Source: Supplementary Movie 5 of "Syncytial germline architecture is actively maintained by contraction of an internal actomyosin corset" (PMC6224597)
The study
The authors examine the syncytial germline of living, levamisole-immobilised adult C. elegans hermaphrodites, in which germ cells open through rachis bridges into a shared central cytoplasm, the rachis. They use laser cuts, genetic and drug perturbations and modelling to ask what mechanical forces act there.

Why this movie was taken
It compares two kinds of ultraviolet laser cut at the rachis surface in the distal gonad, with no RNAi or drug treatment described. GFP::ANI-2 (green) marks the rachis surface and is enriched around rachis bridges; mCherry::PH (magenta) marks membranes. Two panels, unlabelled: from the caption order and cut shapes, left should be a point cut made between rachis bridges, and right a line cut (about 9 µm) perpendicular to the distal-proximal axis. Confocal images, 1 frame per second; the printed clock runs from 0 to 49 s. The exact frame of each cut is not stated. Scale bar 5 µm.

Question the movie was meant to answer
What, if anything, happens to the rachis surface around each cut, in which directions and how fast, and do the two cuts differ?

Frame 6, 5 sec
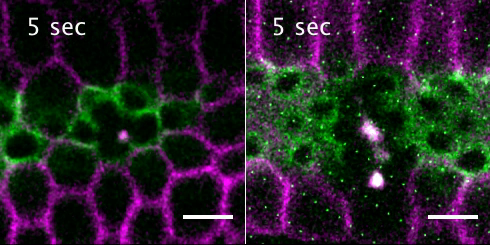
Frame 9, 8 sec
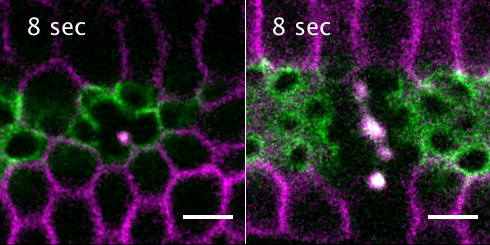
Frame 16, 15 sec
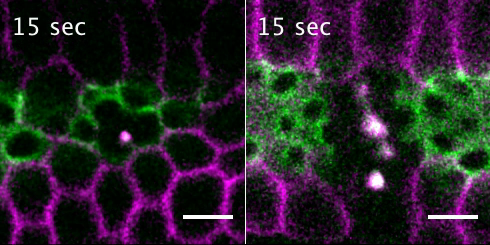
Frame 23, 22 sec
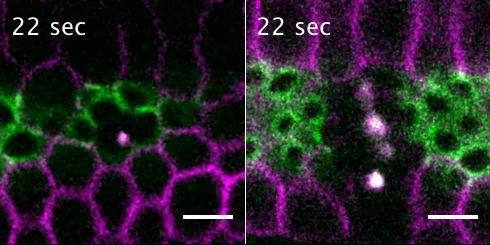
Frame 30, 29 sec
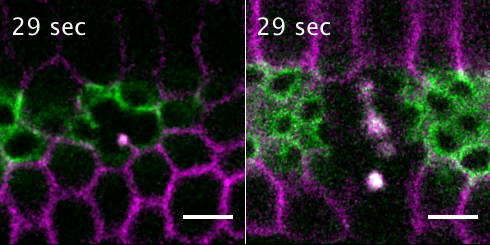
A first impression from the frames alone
Germ-cell partitions tilt away from the gap, so the rachis surface loads the cell walls. Seen: beside the gap, the rachis-facing ends of the side walls shift by roughly 1 µm away from it. Their bases move less, about 0.7 µm on the left and 0.3 µm on the right, so the walls lean. Inference: walls anchored near the gonad periphery act as springs attached to the tense surface, which would help explain why recoil stops. The bases also move, so the outer tissue probably shares some load.

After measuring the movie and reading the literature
Germ-cell walls lean away from a rachis cut
After a laser cut in the tense inner surface of the worm germline, the nearest measurable germ-cell walls bent or leaned away from the gap in two gonads, because their inner ends moved further than their outer ends; whether the walls act as springs that stop the gap opening has not been tested.

What is not tested comes first. No opened movie cuts the germ-cell walls and then the rachis surface, and none follows wall angle in three dimensions. So the claim that walls are springs which stop the recoil cannot be judged here.

What is seen is narrower. The germline is a tube whose inner surface is under tension, with germ-cell walls running outward like spokes. After the line cut, 3 of 3 intact lower-row walls with both ends in view leaned away from the gap. Rachis ends moved 1.15, 1.16 and 0.73 µm; bases moved 0.73, 0.28 and 0.15 µm. Sham differences without a cut were at most 0.15 µm, and a second tracker agreed. The two sides move oppositely, so drift is not the cause. "Tilt" is too simple: the left wall mostly translates and bends only near its tip, and the right wall bends over about 3 µm.

The upper row does not confirm it: of 3 walls, one shows no lean, one is not trusted and one is weak, and their true bases are outside the frame. The lowest scar lies among the lower germ cells and one wall tip vanished, so local damage may make the lower row look stronger.

In Movie 4's distal mid-plane view, 2 of 2 walls flanking a point cut lean away, by 2.04 µm and 0.99 µm, with bases moving almost together. But 0 of 4 walls farther out lean clearly, and 1 of 3 walls on the uncut side shows 0.42 µm, so drift in that jumping gonad adds background. The proximal panel is inconsistent.

The simplest account is attachment: the retracting surface carries the wall ends joined to it, and the outer ends are partly held. That cause is inferred. The paper already states that germ cells adhere to a stiff basement membrane, fixes the base in its model, and argues that rachis contraction is opposed by membrane tension. Supplementary Fig. 1f shows such walls but marks only the gap width; Fig. 2f crops this movie to the rachis. I found no measurement of wall lean there, or in three related germline papers read in part. What is left as new is a measured lean in 5 walls of 2 gonads.

On springs, some wall ends relaxed more slowly than bridges and two still crept at the end, but fits were rough; viscous drag gives the same shapes.

Verdict: observation confirmed in one line-cut gonad's lower row and in two flanking walls of another; attachment likely; spring role undetermined.

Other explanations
1. Walls as springs that help stop recoil (first reader). For: displacement falls towards the base and does not reverse by 49 s. Against or neutral: wall ends on the flanks had fitted times of 23-28 s against about 12-20 s for bridges, and two were still creeping 0.10-0.14 px/s in the last 10 s; fits are rough (one far wall end gave 6 s, one bridge did not fit). About 25% that walls contribute appreciably; not separable here.

2. Viscous drag, no stored elastic load: same geometry, and the slower wall response is compatible. About 45% as the dominant resistance; untested.

3. Laser damage to lower cells: the lowest bright scar lies below the rachis edge, among germ cells, and one wall tip vanished. About 35% as a contributor, 10% as the whole cause; a wall farther out (x about 218) and the flanking walls in another gonad also lean. Damage could explain why the lower row leans clearly and the upper row does not.

4. Focus change or 3D rotation: a curved wall shifting in depth can look bent at its flared end; patch dy reached +0.5 µm at the left wall end. About 15% as the main cause; the mid-plane Movie 4 view argues against it.

5. Drift or uniform shear of the gonad: rejected as main cause because signs oppose across both cuts. In Movie 4 the uncut side moved about 2.2 µm and the cut-side bases about 3.0 µm, so shear can bias individual walls.

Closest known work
PMC6224597 (passages and figures opened, source and nearest): same cuts; reports surface recoil, radial balance with membrane tension and basal attachment; leaning walls are visible in Supplementary Fig. 1f without comment. What is left as new is only the measured difference between rachis ends and bases, in 5 walls of 2 gonads. PMC10112912 (passages opened): cap-1(RNAi), about 10 µm rachis cuts, membrane recoil at the surface; no apical-basal comparison in passages read. PMC11376560 (passages opened): point incisions between bridges, NMY-2 foci tracked radially on the apical surface. PMC8548275 (passages opened): germline hydraulics by cytoplasmic pumping. PMC11586522 (abstract only): viscous shear in Drosophila furrow formation; same kind of coupling, different tissue. PMC10716100 (abstract opening only): force transmission between epithelium and substrate; general analogue.

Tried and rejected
Row fits on upper-left walls overlap the printed clock and failed at y about 24-36. Sequential tracking in Movie 4 distal swapped walls at the jumps; replaced by kymograph-seeded fits with bootstrap, pre-cut sham and uncut-side walls. The uncut-side comparison was only partly clean: 1 of 3 walls leaned 0.42 µm. My earlier wording that both sides of Movie 4 generally agree was narrowed to the two flanking walls. Movie 4 proximal: small early shifts of about 0.2-0.3 µm, later inconsistent. Movie 3 lateral walls: mixed shifts with drift, wrong cut direction. Time constants were too rough to separate elastic from viscous. Six literature searches found no report of wall lean after rachis cuts; limited to titles and abstracts.

